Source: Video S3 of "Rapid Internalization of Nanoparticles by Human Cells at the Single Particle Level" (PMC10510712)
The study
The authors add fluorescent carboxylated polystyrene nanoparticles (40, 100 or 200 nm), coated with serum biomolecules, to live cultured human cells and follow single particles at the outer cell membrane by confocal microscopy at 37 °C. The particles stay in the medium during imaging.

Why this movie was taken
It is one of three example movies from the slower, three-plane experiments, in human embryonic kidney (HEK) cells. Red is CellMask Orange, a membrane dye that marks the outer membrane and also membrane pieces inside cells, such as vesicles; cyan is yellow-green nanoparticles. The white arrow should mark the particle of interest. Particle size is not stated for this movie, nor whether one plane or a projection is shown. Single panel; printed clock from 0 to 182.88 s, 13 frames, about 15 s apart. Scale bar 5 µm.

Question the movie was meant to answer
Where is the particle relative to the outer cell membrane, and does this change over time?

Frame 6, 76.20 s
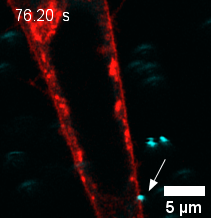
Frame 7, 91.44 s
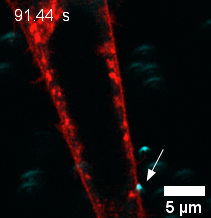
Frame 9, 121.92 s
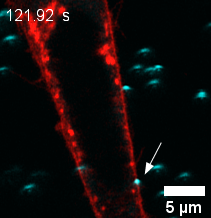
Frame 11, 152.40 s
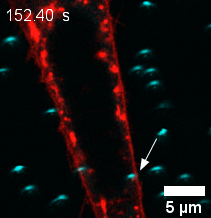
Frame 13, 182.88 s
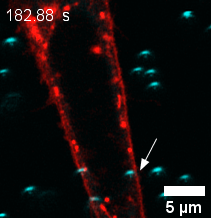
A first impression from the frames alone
The particle changes sides of the membrane and changes depth at about the same time. Seen: the particle is compact and on the CellMask line at 107–122 s. From 137 s it lies on the cytoplasmic side in four successive frames, and its image becomes arc-shaped like the particles on the coverslip. The membrane line barely moves. Known: endocytosis can take in a bound particle within minutes. Inference: the cell internalises it, perhaps low on its side wall, or the particle slips into the cleft between cell and glass. The linked change in side and depth would allow a basal-edge route that a single plane cannot tell from uptake.

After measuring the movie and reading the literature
Nanoparticle crosses the cell edge and changes depth
In one filmed event, a 200 nm bead slides along a cell's edge for about 107 seconds, then appears about half a micrometre inside the outline with a blurrier, arc-shaped image that suggests a change of depth; the authors already present this as uptake, and one plane cannot prove whether the bead is inside or under the cell.

What cannot be tested comes first. The released movie shows one plane or projection, without a quencher or a marker for the underside of the cell. Whether the bead is enclosed, and by what mechanism, is therefore untested. Everything below concerns 1 bead in 1 cell.

The side change is seen. The bead lies on or just outside the CellMask line through frame 9 and 0.4-0.7 µm inside it in 4 of 4 later frames, while the nearby edge hardly moves. The image change is also seen. The spot's elongation is 1.10-1.30 in 8 frames and 1.51-1.67 in the next 4, without overlap at three clipping levels. The focal plane jumps in this movie, but at frames 1-2 and 7-8, not at 9-10. The bead's movement changes as well, from irregular slides of up to 1.4 µm per frame to short steps in one direction.

The first reader's comparison with coverslip beads needs narrowing. The images are similar in form, but saturation-matched glass beads are wider in 16 of 16 comparisons. The bead has moved toward that kind of image without reaching it. Correlation with its own earlier image falls only slightly, so depth is a coarse inference.

Uptake low on the side wall fits best, about 70%. The bead still moves about 1 µm relative to the glass, looks nearer focus than glass beads, and the cell edge shows no overhang. Against it, two other beads with arc images lie at or just inside the left outline, so a bead under the edge can look internal; no stained vesicle is seen, though the authors saw one in only 7 of 45 comparable 100 nm events; and the depth sign appears in 0 of 3 other movies where it could be judged. A bead in the cell-glass gap keeps about 18%, a swap of beads during the 15 s gap 8%, and optics or channel delay 4%.

The source paper already shows this event. Its caption calls it internalization of a 200 nm particle, and its 106.7 s dwell matches the only one of ten 200 nm events above a minute in Figure 2f. The authors tracked three planes, so they may hold the answer, but I found no depth trace in the text, Figures 1-5 or the supplement parts read. The nearest outside work, PMC6940367, shows uptake from the underside near the cell edge for particles fixed to the glass.

What remains new is small: one event in which side and image depth change together, and a caution about judging entry from lateral distance alone. Neighbouring planes would settle it.

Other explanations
1) Still outside, in the cell-glass cleft: about 18%. For: arc image like beads near glass (similarity up to 0.86-0.98). One bead stays fixed relative to glass within about 0.7 px over 183 s, on or 0.15-0.25 µm inside the left membrane peak, and another first appears in frame 13 about 0.3 µm inside, so 2 other beads in this cell show that such positions can be imaged. Against: about 1 µm of motion after crossing; image narrower than glass beads in 16 of 16 comparisons; a 200 nm bead would have to travel 0.4-0.7 µm under the edge. Decisive test (other planes or quencher) cannot be run here.

2) Identity swap between frames 9 and 10: about 8%. For: 15 s gaps; other beads visit the membrane in single frames (frame 9 near y87, frame 10 near y147); shape and side change in the same interval, as a swap would give. Against: the gap is 0.55 µm along and 0.42 µm across, no larger than earlier steps along the membrane, and brightness is similar. Cannot be excluded without faster frames.

3) Optics or scan delay: about 4%. Focus-dependent shift of glass beads is about 1.8-2.4 px in y and about 1 px or less in x; a y shift alone would move the bead outward relative to this membrane by about 0.3-0.5 px (inference). Channel delay could offset a moving bead, but not to the same side in 4 of 4 frames while its steps shrink.

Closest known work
Nearest: PMC10510712 (source, opened). Same event, reported as internalization. Left over: only the coupled change in image shape (1 event) and the caution it implies.

PMC6940367 (opened): cells take up reovirus and ~100 nm gold particles from the ventral side, preferentially under the cell edge. Same: entry near the edge at the glass. Differs: particles pre-bound to the substrate, HeLa shown in the passages read; here the bead arrives from the medium and first slides on the side wall.

PMC4273230 (opened): ~100 nm particles enter without accumulating at the CellMask-stained membrane; population intensity, no single-particle depth.

PMC3637372 (opened): dynamin-dependent uptake of polystyrene and silica within seconds; no depth route in the passages read.

PMC3599262 (not opened, search text only): Trypan Blue quenching or imaging flow cytometry separates adsorbed from internalized particles, the control missing here.

PMC2592694 (not opened, search text only): dengue virus diffuses on the surface before capture by a pre-existing clathrin-coated pit.

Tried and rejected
Focus jump as cause of the shape change: rejected, jump at frames 7-8, change at 9-10. Display saturation as cause: rejected, ratio separation survives clipping at 200 and 150. Defocus shift as cause of the inward move: wrong axis and too small. Bead stuck to glass: about 1 µm of motion relative to glass beads. Bead fully at glass depth: not supported, 0 of 16 width comparisons match. Overhanging side wall: not supported. Cell drift: small. Automatic values that caught the drawn arrow or scale bar were ignored: frames 10-13 at y160/y170 and some profile maxima, and seed I in several frames. In S1 and S5 shape was judged untestable. No z calibration was possible.

